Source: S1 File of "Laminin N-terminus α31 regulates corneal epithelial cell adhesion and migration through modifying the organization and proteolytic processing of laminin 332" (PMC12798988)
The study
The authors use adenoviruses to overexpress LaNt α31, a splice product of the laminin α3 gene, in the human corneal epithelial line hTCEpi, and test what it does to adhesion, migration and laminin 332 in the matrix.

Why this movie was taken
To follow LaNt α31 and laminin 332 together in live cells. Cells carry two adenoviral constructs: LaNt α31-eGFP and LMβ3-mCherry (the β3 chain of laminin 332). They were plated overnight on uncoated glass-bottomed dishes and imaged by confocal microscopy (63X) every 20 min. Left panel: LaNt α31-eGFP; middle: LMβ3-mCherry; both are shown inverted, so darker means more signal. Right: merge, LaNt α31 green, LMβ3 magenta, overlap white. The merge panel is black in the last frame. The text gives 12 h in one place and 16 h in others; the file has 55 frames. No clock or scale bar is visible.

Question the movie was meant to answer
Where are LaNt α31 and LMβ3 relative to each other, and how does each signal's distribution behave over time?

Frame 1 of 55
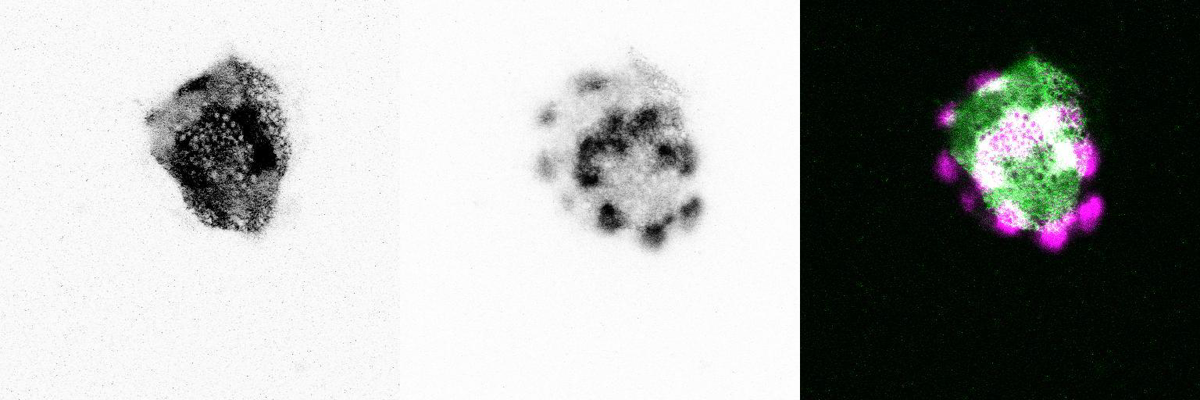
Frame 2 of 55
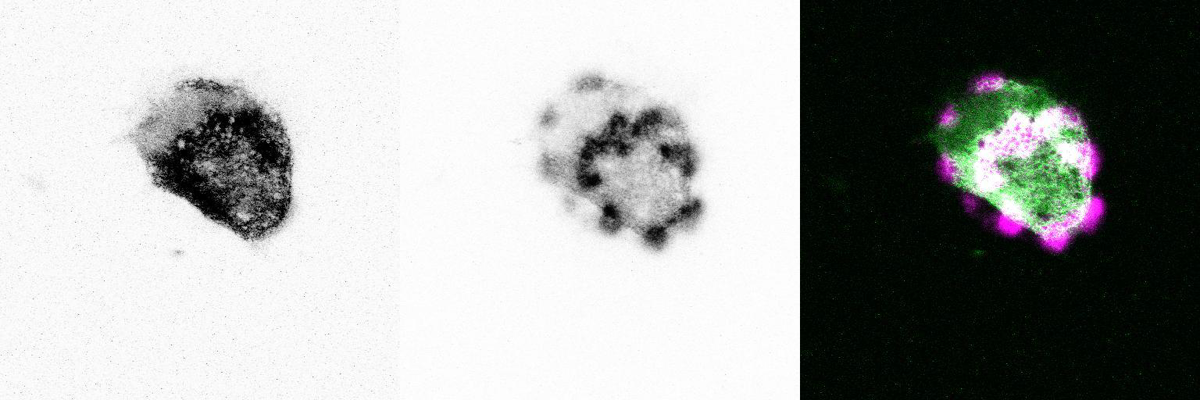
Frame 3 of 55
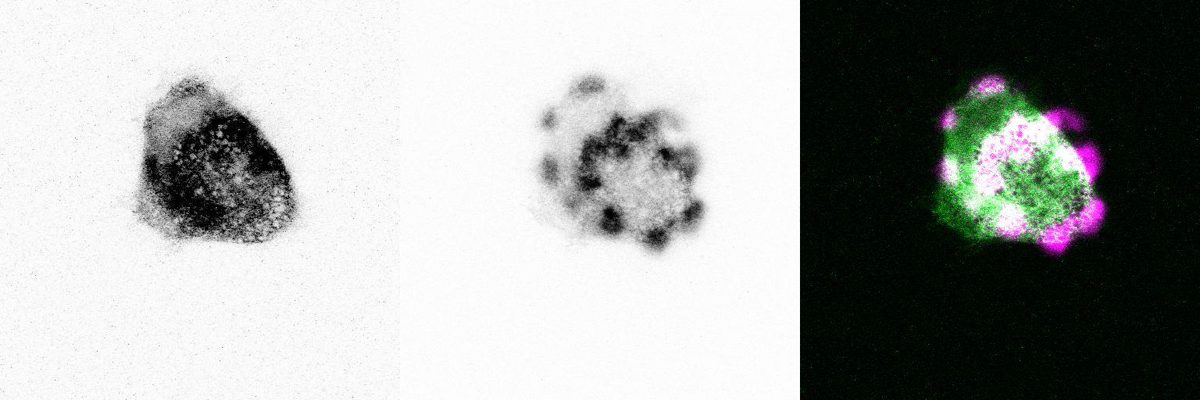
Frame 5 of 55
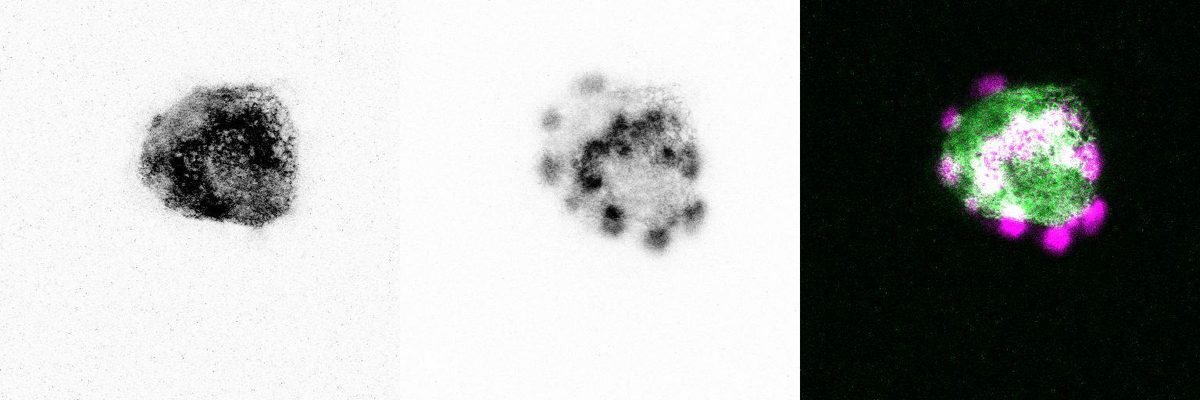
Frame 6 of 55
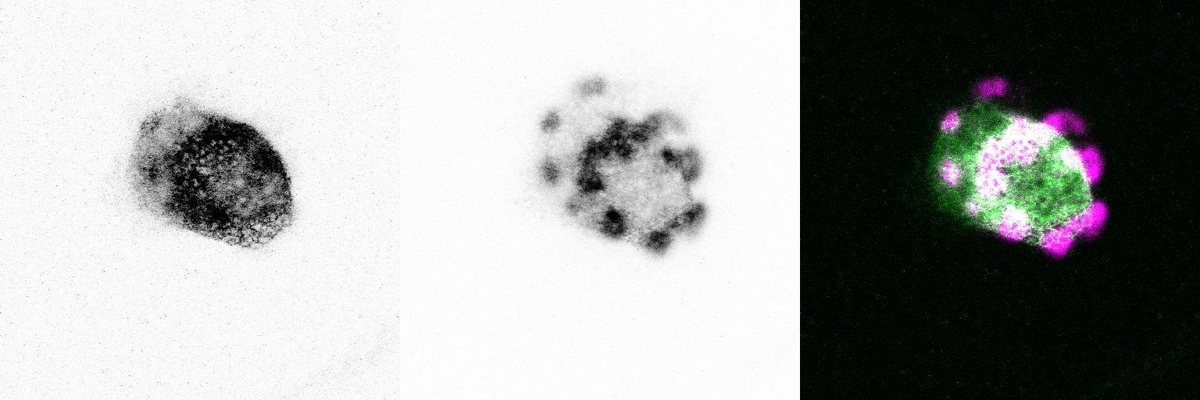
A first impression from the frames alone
LaNt α31 enrichment appears and fades at fixed laminin 332 patches as the cell covers and uncovers them. The frames show LMβ3 patches holding position for the whole file. LaNt α31 spots form over several patches inside a pale lamella (frames 6, 16, 19, 44), fade when the cell uncovers them, and can return at the same site. Cover alone is not enough, because covered patches sometimes lack contrast (around frame 51). Stable co-deposition of LaNt with laminin would not predict this. My inference is a cell-held or rapidly exchanging LaNt pool that needs a second condition, such as integrin engagement or close membrane apposition.

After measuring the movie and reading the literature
LaNt α31 spots follow the moving cell edge
In the one cell filmed, fixed laminin patches at the cell's rim showed bright LaNt α31 in 0 of 20 clearly uncovered views and 257 of 287 covered ones, so much of the reported forming and vanishing of clusters there coincides with the cell edge moving on and off the patches.

One corneal epithelial cell shifts its edges for 55 frames over fixed laminin 332 patches. What cannot be tested comes first: there is no membrane, free-eGFP or integrin channel, no second movie, and cover has to be read from the LaNt α31-eGFP itself.

Within those limits the reader's main observation holds at the rim. Patches move by less than a pixel (SD). Across six rim patches, the core was bright in 0 of 20 clearly uncovered patch-frames, 2 of 23 partial ones and 257 of 287 covered ones. From frame 21 on, five of six patches gain 1.8-2.2 times their surround, above 60 mock patches (0.77-1.25); over all frames patches 9 and 16 do not exceed mock. Patch 16 never clearly does.

LaNt signal jumps abruptly: 39 drops and 45 rises within one 20-min step. In 54 of 84 the surrounding cell signal also changed by at least 40%. The other 30 could have been true cluster turnover. Inspected, none had a fully covered core in its low frame: the edge cut across the patch, leaving at least half of the core empty in 21 and 23-50% in 9. So large jumps here are mainly covering and uncovering.

Several results limit this. Contrast is not constant under cover: 78 of 287 covered patch-frames lack a clear spot, and 26 of 152 steady-surround pairs change contrast by over 40%. Some of these are edge cuts, but not all were inspected, so modest turnover or a second condition remains possible. The reader's example, frame 51, is however enriched. Loss is incomplete: a faint patch-shaped residue remains, which may be bleed-through or a matrix-bound pool; the paper's cell-free matrix shows weak LaNt.

The cause is not settled. The mCherry signal gains by about the same fold at the same five patches, as simple closeness of the cell would predict, but GFP bleed could account for much of that. A cell-held pool is inference; binding and integrin engagement are untested.

The source paper already reports rapid formation and disassembly of LaNt clusters at LMβ3 sites, and Fig 2C shows this same cell. It does not, in what was read, tie this to the moving edge. That link is all that is new, in one cell: a useful caution about the reported dynamics rather than a separate discovery. No other live account was found.

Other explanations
1. Generic closeness, folding or thickness of the cell at laminin adhesions (about 0.45). For: mCherry also gains 2.04-2.25 times more at patches 13, 14, 15, 7, 9 than in their surround, the same fold as GFP. Undecided because GFP may bleed into mCherry: a neighbour cell has slope about 0.25-0.29, close to the surround gain of 0.28-0.36. Bleed cannot be all of the red cell signal, as own-cell R/G rises from 0.35 to about 0.7.
2. Secreted LaNt captured and released in place within 20 min (0.1-0.15). For: co-precipitation, Fig 2D; some contrast changes under a steady surround. Against: none of the 30 inspected jumps had a fully covered core in the low frame.
3. Stable co-deposition as the main signal (below 0.05). Against: large loss and return in 20-min steps. It could explain the residue; Fig 2B shows weak LaNt in cell-free matrix.
4. mCherry bleed into GFP as the main signal (below 0.05). Against: uncovered patches show only about 9-17 levels. It could explain the residue.
5. Focus, registration or saturation (below 0.05). Against: contrast at patches 13-16 is not synchronised (r -0.15 to 0.26), focus covariate, clipping about 1% or less. For: contrast correlates with patch LMβ3 brightness (rho 0.29-0.81), so focus or bleed contributes something.
6. A second condition besides cover (about 0.15-0.2). For: patch 16 and the steady-surround contrast changes. Against: frame 51 is enriched; 6 of 7 newly covered cases at patches 13-15, 7 and 9 were already at 1.67-2.03, the other being patch 9, frame 6, at 1.06.

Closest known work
Nearest: PMC12798988 (source, opened). Same cell, same clusters, reported as rapid assembly and disassembly at LMβ3 sites. Left as new: only the link to the moving edge, counted in this one cell.
PMC9788559 (LaNt review, opened, passages): LaNt as laminin regulators; no live dynamics found.
PMC9328196 (LaNt α31 mouse, opened, passages): mentions LM332 clusters beneath overexpressing keratinocytes; no live patch dynamics found.
PMC5141367 (netrin-4, opened, passages): related protein binds laminin γ1 and disrupts networks; not a cover effect.
PMC7710073 (opened; searched words gave no match).
PMC3341393 (not opened, abstract opening only): Lm332 matrices deposited by cells.

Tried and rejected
Patch/ring ratio with partly uncovered rings: edge-biased, replaced by plane fit and mocks. Strict full cover: almost never met at rim patches (0-2 frames) except patch 16, where only 8 of 19 frames exceeded 1.15, so fully covered behaviour is poorly sampled. mCherry as closeness control: undecided because of bleed. Residue as co-deposition: cannot be told from mCherry bleed. Surround change as the sole test of edge motion: missed 30 of 84 jumps, so these were inspected. Dwell-time build-up: too few events. Contrast rises weakly with time at 13-15 (rho 0.33-0.41), unexplained.

